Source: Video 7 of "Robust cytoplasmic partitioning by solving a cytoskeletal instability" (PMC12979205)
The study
The authors use undiluted Xenopus laevis egg extract, which can form compartments without cell membranes between them, along with zebrafish and Drosophila embryos and theory. They study microtubule asters, the compartments around them, and the role of cell-cycle timing.

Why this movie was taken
Extract with added frog sperm received morpholinos against cyclin B1 and B2 translation, a more selective treatment than the general translation inhibitor cycloheximide. It was broken into droplets in mineral oil, to reach a high morpholino concentration (on-screen label) and to mimic embryo-like confinement. After a title card, the droplet view has two panels. Left: one plane (z = 0 µm), microtubules green (labelled tubulin), NLS blue (GFP-NLS, marking nuclei). Right: maximum-intensity projection of lipids in magenta (a membrane dye marking lipid organelles and so the compartments). Spinning disk confocal. The largest droplet is 460 µm across. Clock in minutes, 129.78 at the last frame; start time and frame interval not known here. Only the title card and last frame were checked, so other sections are possible.

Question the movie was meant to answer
How do microtubules, nuclei and lipid compartments behave over time in confined extract when cyclin B translation is blocked?

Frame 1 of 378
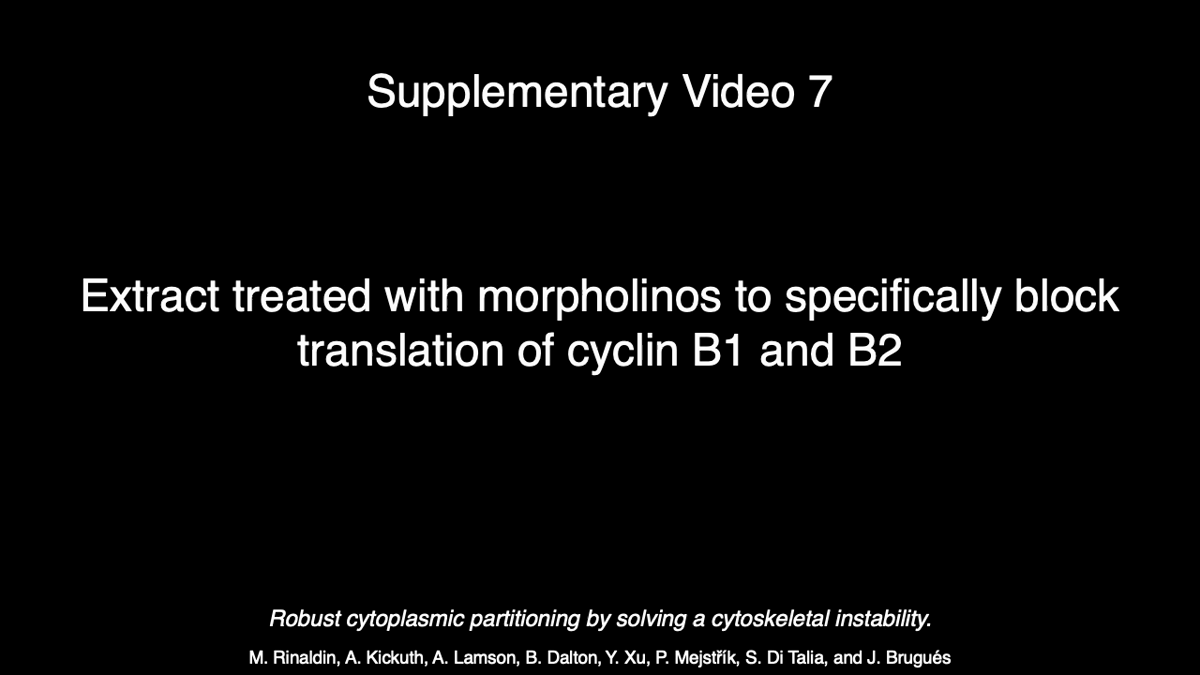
The system is undiluted Xenopus egg cytoplasm, which can divide itself into cell-like compartments without membranes between them. Added sperm supply DNA, which the extract packages into nuclei that import GFP-NLS, and centrioles, which recruit egg proteins to become centrosomes. In interphase, each centrosome organizes a microtubule aster that grows outward by nucleation and plus-end polymerization, while dynein carries lipid organelles inward. Where neighbouring asters meet, factors known from other work, such as PRC1 and Kif4A, can limit their interpenetration and keep a boundary.

A cycling extract makes cyclin B, activates Cdk1, enters mitosis and disassembles its large interphase asters before rebuilding them. Here morpholinos block translation of cyclin B1 and B2, so the extract should stay in interphase while most other protein synthesis continues. The experiment asks whether compartments hold when asters get no mitotic reset. The paper's title speaks of a cytoskeletal instability, so one possibility is that stronger asters invade weaker ones and compartments merge; droplets add an embryo-like boundary.

The state of the extract cannot be read yet: this frame is a title card naming the treatment, with no microtubules, nuclei or lipids shown, so it gives no evidence of arrest or partitioning.

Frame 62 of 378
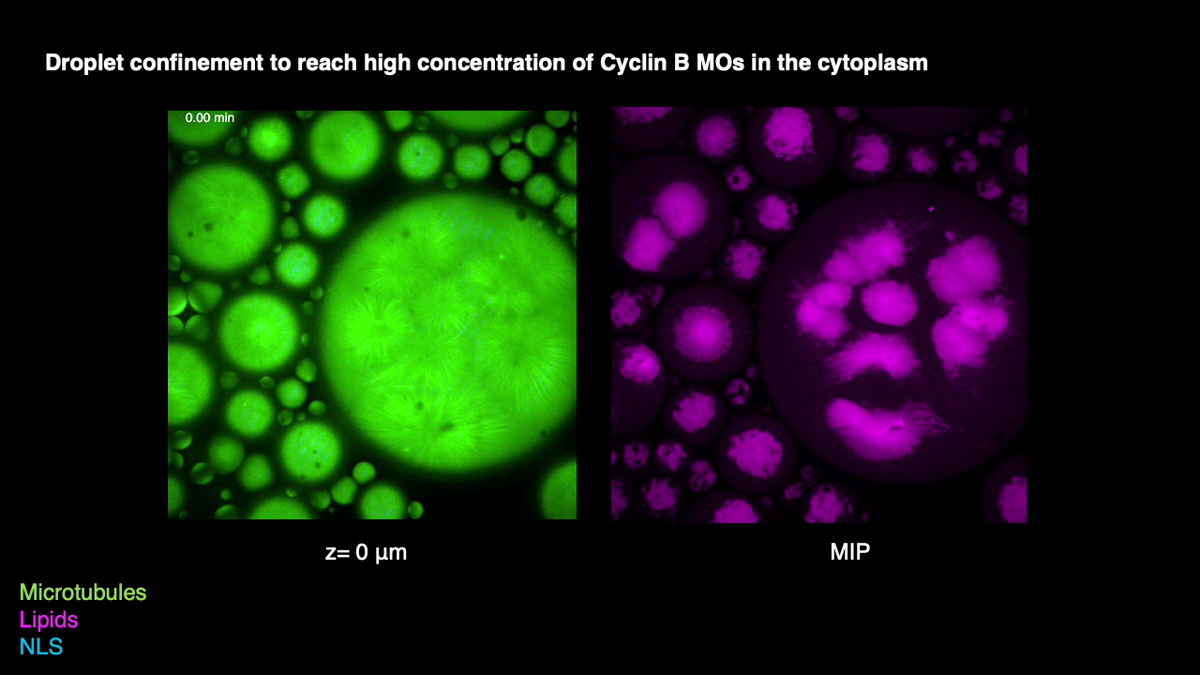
At the clock's zero, the extract is already in an interphase-like state and partitioned. In the largest droplet, several microtubule asters send long radial arrays into the shared cytoplasm, and lipid organelles sit in about seven bodies, leaving a lipid-poor periphery. Most bodies are lobed, giving roughly a dozen lobes: three in the left body, two in each right-hand body, several along the upper one. Each lobe may mark one organizing centre. Dynein moving organelles toward microtubule minus ends probably produced this pattern before recording began.

The lobed bodies, and two touching masses in the upper-left droplet, could be asters separating after centrosome duplication or neighbours starting to merge; one time point cannot tell. Many smaller droplets hold a single lipid mass, and one shows microtubules radiating from its centre, so confinement seems to leave room for only one or two organizing centres. In other work, extract without centrosomes also self-organizes (PMC12516129), so not every mass need contain a centrosome.

Compact nuclei are not resolved, since the faint striped NLS signal looks like an imaging pattern. Long asters fit low Cdk1 activity, but arrest must be judged over time.

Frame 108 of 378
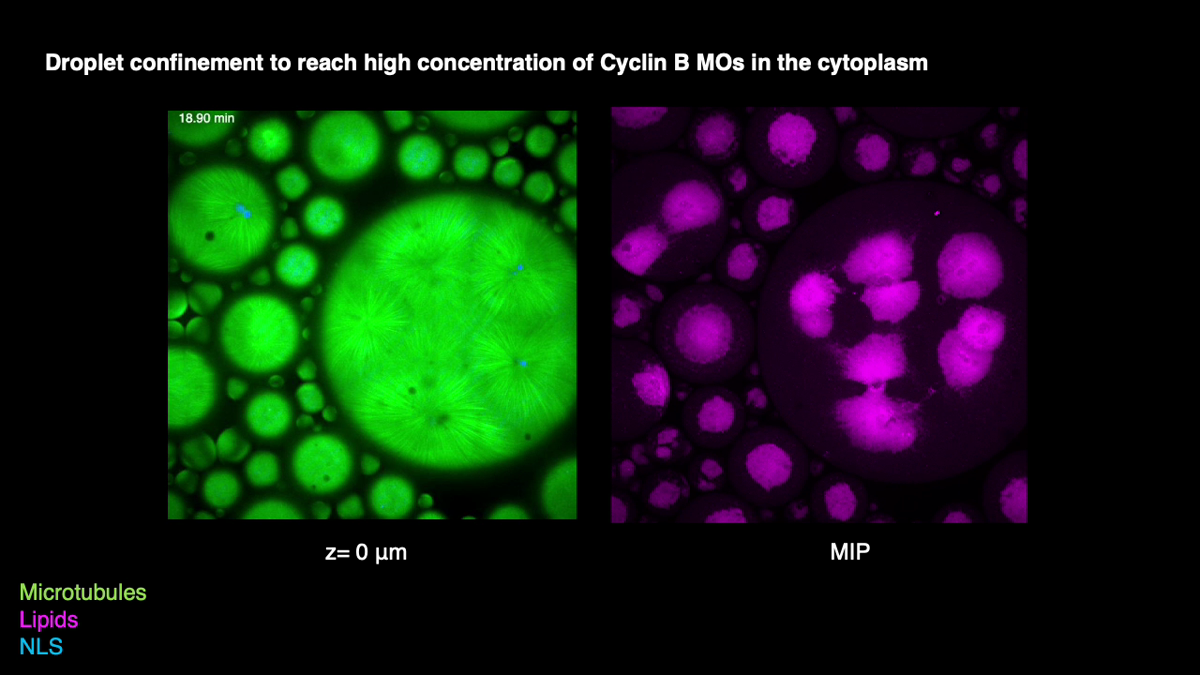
The extract settles deeper into interphase while its compartments already begin to merge. Asters grow clearer and nuclei import GFP-NLS, which requires intact envelopes: two compact NLS bodies appear in the upper-left droplet by about 9 min, and NLS concentrates at the upper-right and right aster centres of the largest droplet by 17-19 min. No mitotic disassembly occurs, though 19 min is too short to prove arrest.

Lipid organelles gather more tightly, as expected if dynein hauls them inward. In the largest droplet, lobes within one body round up together first: the upper-right body's two lobes lose their cleft by about 9 min, and the upper body's lobes consolidate.

Separate bodies then come into contact. The upper and central masses abut along a flattened face, and the lower two become joined by a thin lipid bridge. A round, lipid-free body, probably a nucleus, sits in the upper of these two and moves about 35 µm between roughly 15 and 19 min, into the bridge. Nucleus and organelles are therefore both drawn toward the neighbour, an early step toward fusion. The upper-left droplet's pair instead moves apart, with only a thin neck left.

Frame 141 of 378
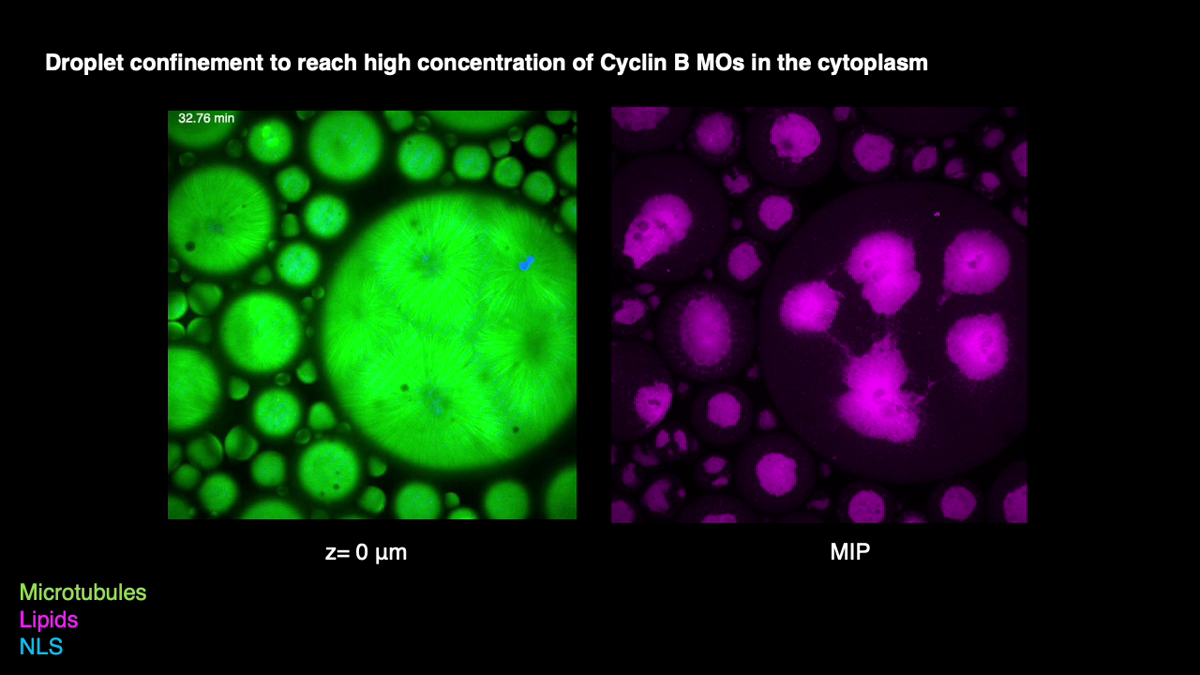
Compartments are now fusing while the extract remains in interphase: asters stay long and radial, with no mitotic disassembly over this 14-minute interval. In the largest droplet, the right-hand pair coalesces by about 23 min, the bottom pair's lipid bridge widens into a broad connection by about 25 min, and the left mass absorbs its smaller lobe by about 28 min. The upper and central masses lose most of their flattened seam last, leaving a waist. Roughly five lipid domains remain.

Fusion also brings nuclei together. The lipid-free body that entered the bottom pair's bridge moves on until it lies about 20 µm from a second such body in the bottom mass, by about 27 min; both are probably nuclei. This is what aster invasion predicts, with dynein drawing organelles and nuclei toward a shared centre, but attraction between centres without invasion remains possible. Lipid strands between the left and bottom masses suggest further transport.

The upper-left droplet's pair also merges, so its earlier separation was not lasting. NLS bodies enlarge at the upper-right aster, consistent with continued import. NLS disappears from the right aster's plane by about 22 min, as that domain fuses, and dims in the upper-left droplet as its pair moves; nuclei leaving the single plane explain this better than envelope breakdown, since the asters stay intact.

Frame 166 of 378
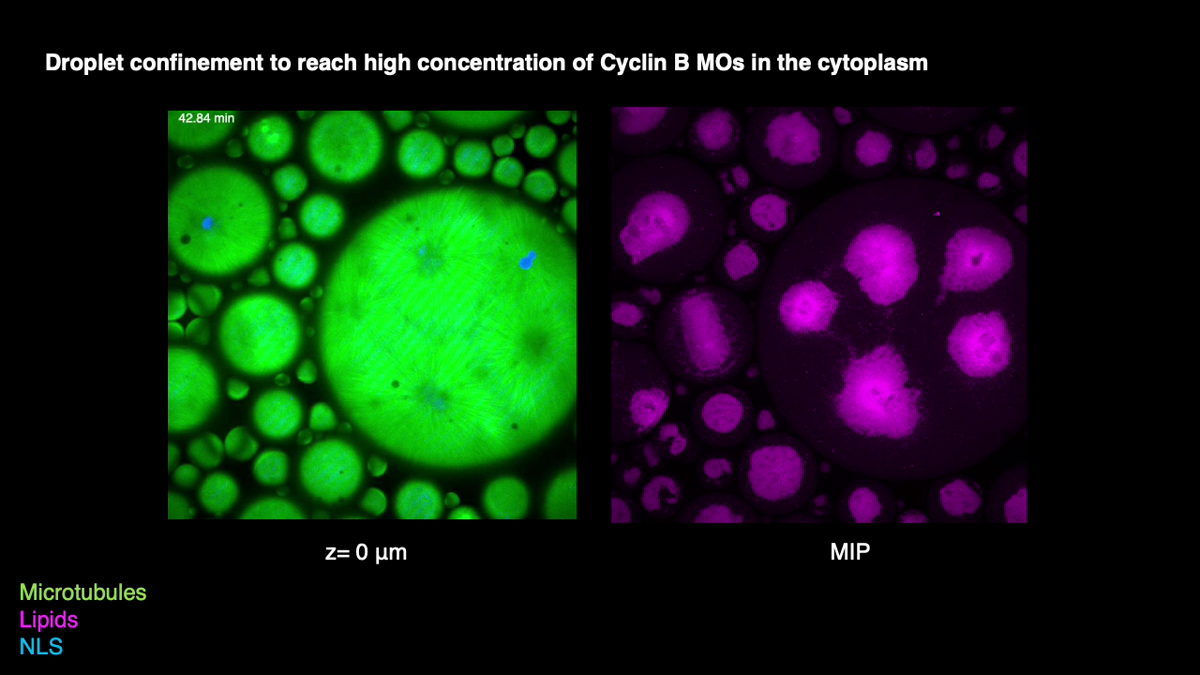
The largest droplet has slowed from fusing compartments to consolidating those already fused. Its five lipid domains persist for these ten minutes: the upper fused mass becomes more compact and its waist partly fills in, while the bottom mass pulls in its ragged lobes. This fits dynein still drawing organelles toward shared centres. The lipid strand between the left and bottom masses thins and is nearly gone by 42.84 min, so a bridge does not always lead to fusion; the remaining asters may be too far apart or too evenly matched for one to capture the other.

Long radial microtubules persist, and NLS signal grows near the upper-right aster, where a lipid-free hole matches the nucleus. NLS also strengthens in the upper-left droplet, supporting intact, importing nuclei and continued interphase.

Confined droplets differ. In one medium droplet, lipids stretch into a bar with fainter flanking material, while a smaller droplet's mass broadens. Aster rearrangement or weaker inward transport could explain this; local mitosis is not established.

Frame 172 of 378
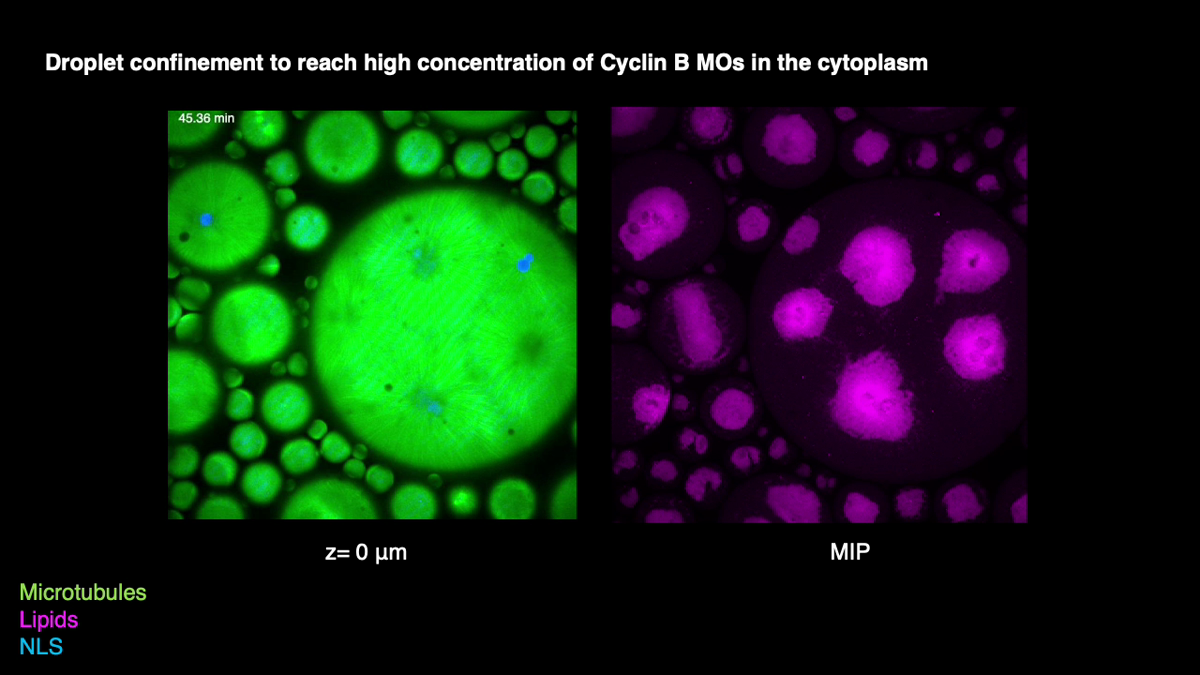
The extract remains in interphase while droplet coalescence begins to change what is confined together. A small droplet beside the largest one disappears as a separate body by 44.10 min, and its lipid mass now lies just inside the larger droplet's edge, probably because their cytoplasms joined; overlap in depth is a less likely reading of the projection. A medium droplet near the lower edge also appears to fuse with its neighbour, giving a bigger droplet with an elongated lipid mass and off-centre microtubule bundles. Both are mergers driven by the oil interface, distinct from aster invasion.

The newcomer's lipids stretch slightly but do not move inward over the next minute or so, suggesting that nearby asters have not yet captured them. The five original domains persist, with the upper one rounder. Long radial arrays remain and NLS signal is a little more compact beside the bottom aster, consistent with continuing nuclear import. The lipid bar in the medium droplet also endures, so its cause stays open.

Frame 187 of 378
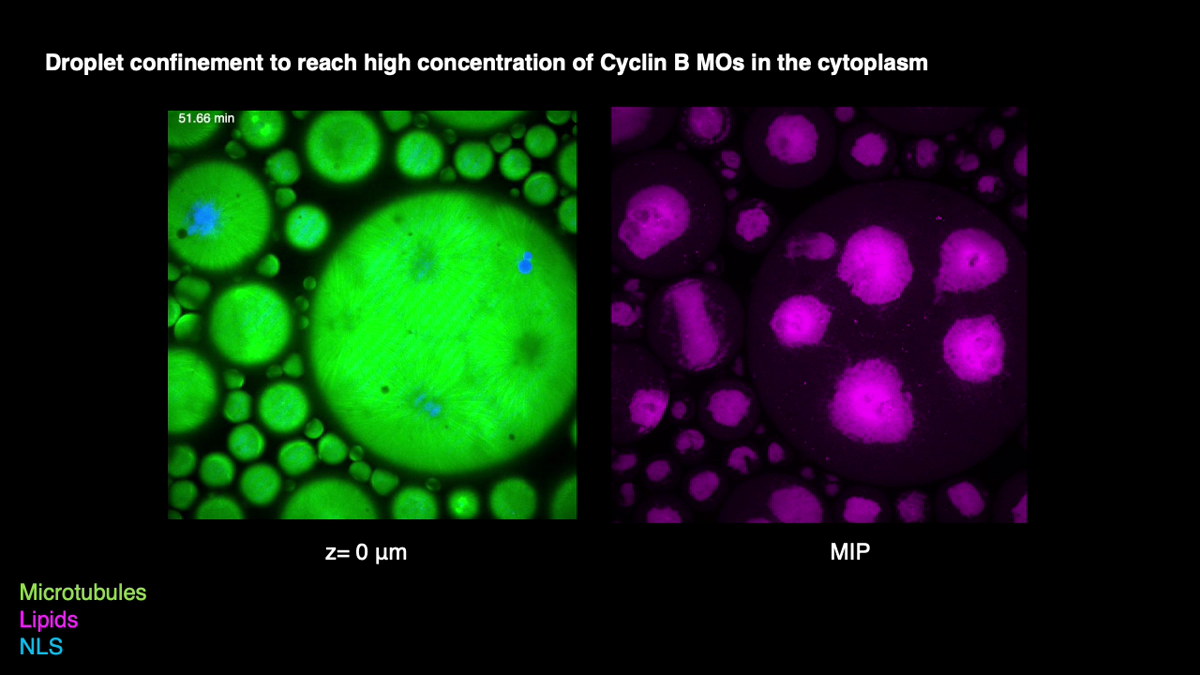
The upper aster in the largest droplet now appears to be capturing the newcomer's lipids. Between about 45 and 52 min they flatten, stretch and move inward at roughly 6 µm/min until their dense leading end nearly touches the upper mass, while the trailing end thins into a ragged fringe. This directional pull fits dynein transport along microtubules that have grown into the added cytoplasm, replacing the earlier stall. Flow from droplet fusion could contribute, but the delayed, steady approach favours transport. The original five domains persist and their outlines smooth slightly.

In the upper-left droplet, one nucleus abruptly loses its containment of GFP-NLS. Its signal is a compact body about 23 µm across through 50.40 min and a spiky cloud nearly 50 µm across by 51.66 min, still bright. A body leaving the imaging plane would normally dim and blur rather than spread this way, so its envelope has probably ruptured. A second, smaller NLS body lies at the cloud's edge. Mitotic entry from incomplete cyclin B depletion is possible, but the radial microtubules and lipid mass remain, so it is not established. The largest droplet's upper-right nuclei keep compact NLS signal, so any such change is local.

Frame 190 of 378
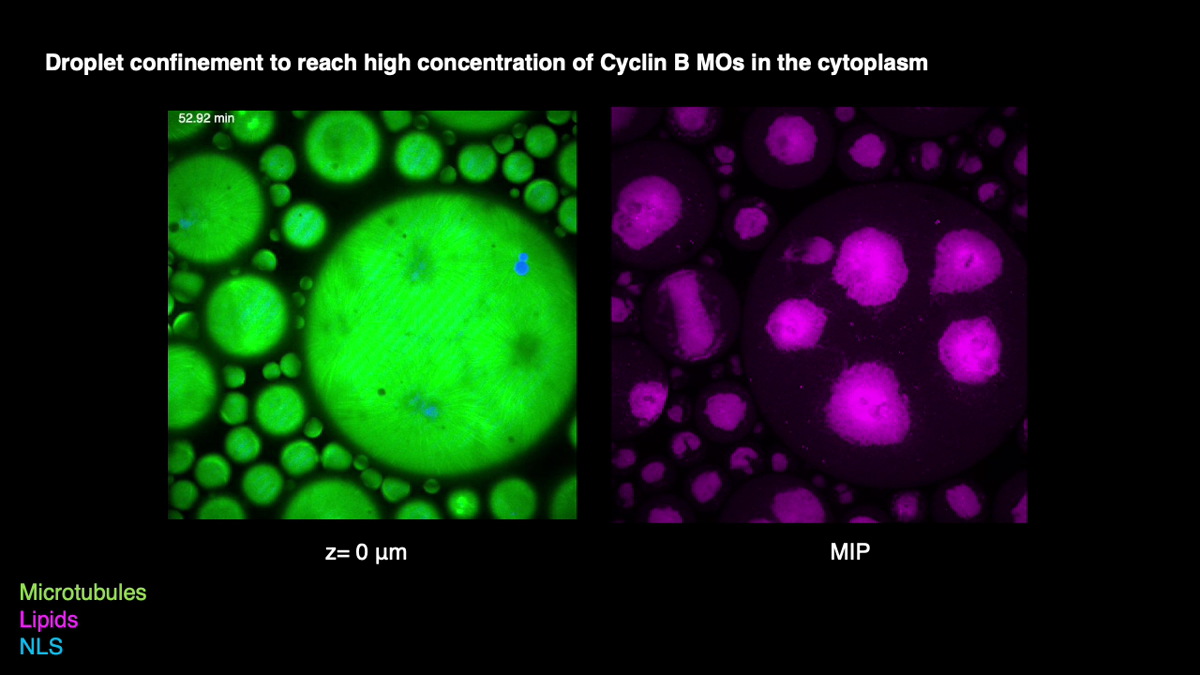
The ruptured nucleus in the upper-left droplet has now lost nearly all its visible GFP-NLS: the broad cloud at 51.66 min is gone about a minute later, leaving faint patches. Reporter spilling through a breached envelope and diluting into the droplet's cytoplasm is fast enough to explain this. What remains compact lies where the small NLS body sat at the cloud's edge, so it is probably a second, intact nucleus rather than a remnant of the first. The droplet also shifts, so some nuclear material may have left the single imaging plane.

The droplet's microtubules still radiate to its edge and its lipids form one rounded mass, so the aster disassembly expected at mitosis is not seen. One nucleus failing beside an intact neighbour in the same cytoplasm also argues for local rupture over mitotic entry, though a local Cdk1 rise cannot be excluded.

In the largest droplet, the newcomer's trailing lipids gather into a compact body beside the upper mass, but the two have not fused. Compact NLS signal persists at the upper-right aster, and the five original domains hold, indicating continued interphase there.

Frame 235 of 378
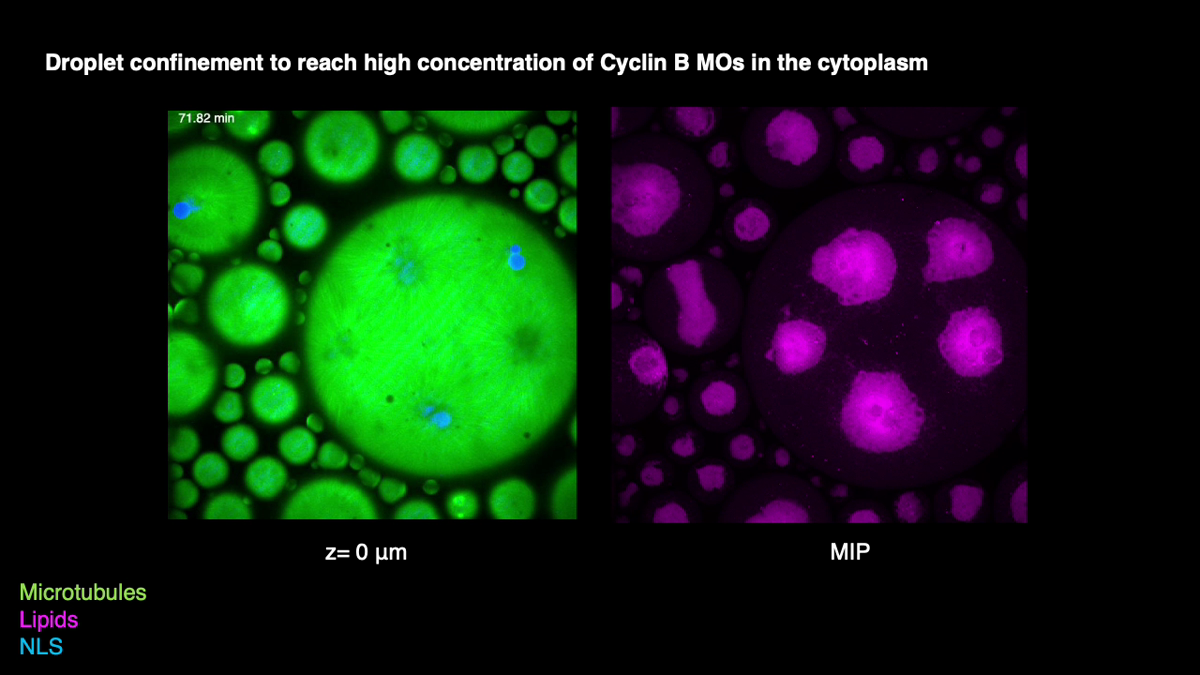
The upper aster in the largest droplet completes its capture of the newcomer's lipids. The compact leading body meets the upper mass between about 54 and 58 min and its trailing strands are reeled in. By 68 min it is a broad lobe with little seam, still bulging at 71.82 min. The slow, one-way absorption supports dynein transport toward the stronger organizing centre. The original five domains stay separate, so long interphase alone has not made every neighbour fuse; spacing or balanced asters may hold them.

In the upper-left droplet, the small NLS body that survived beside the ruptured nucleus grows steadily and brightens, reaching about 35 µm across by 68-72 min. Ragged NLS-positive material clings to its side, where the cloud had been, probably the remains of the ruptured nucleus. So the droplet still supports nuclear import, which argues against mitotic entry there. NLS also strengthens near the bottom aster. With long radial arrays and no mitotic disassembly over 72 min, interphase arrest is better supported; cycling extract filmed in the same study enters mitosis about every 37-44 min.

In the medium droplet, the bar takes in its flanking lipids but stays elongated.

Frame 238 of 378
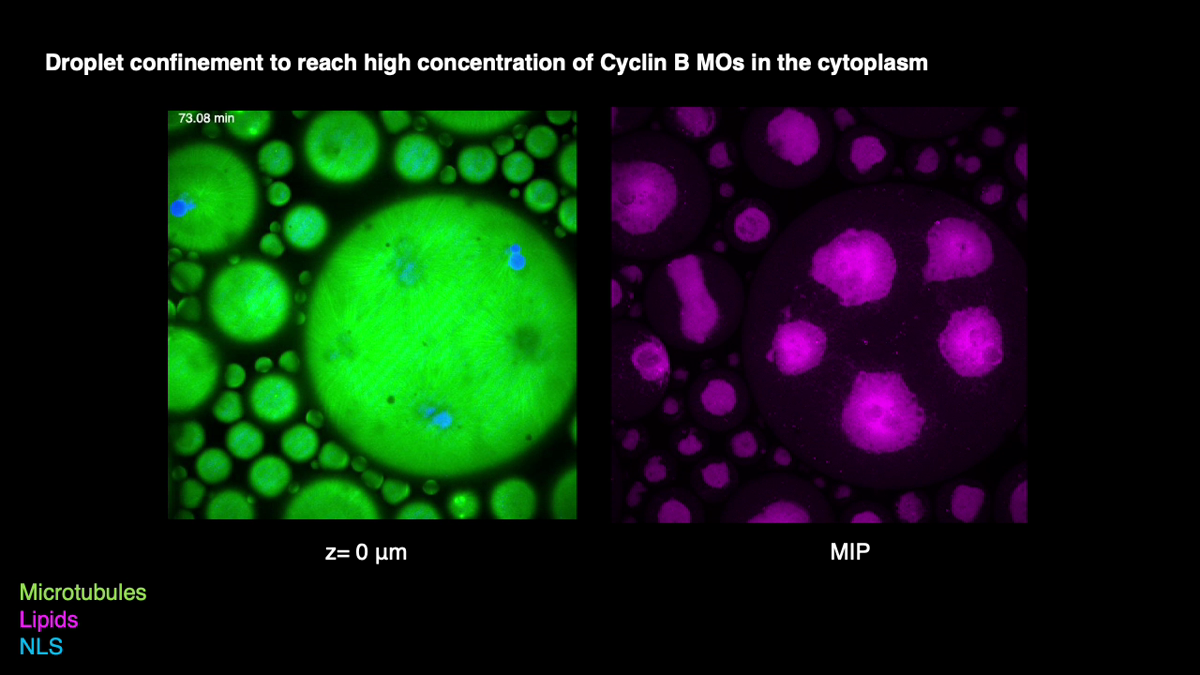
The extract stays in interphase, and its compartments do not visibly change over this 1.3-minute interval. In the largest droplet, all five lipid domains keep their shapes and spacing, and long microtubules still radiate from the aster centres. GFP-NLS remains concentrated near the upper-right and bottom asters, so nuclei there probably still have import-competent envelopes. The lipid bar in the medium droplet also persists. Dynein may still be pulling organelles inward, but any net movement is too slow to see over so short a time.

What moves is whole droplets: several small ones shift together, and the upper-left droplet slides slightly outward, carrying its bright nucleus closer to the edge of the field. Oil flow or repacking probably causes this, not the cytoskeleton. The ragged NLS-positive material stays attached to that nucleus as it drifts, so it belongs to the same aster centre rather than being out-of-focus signal from elsewhere.

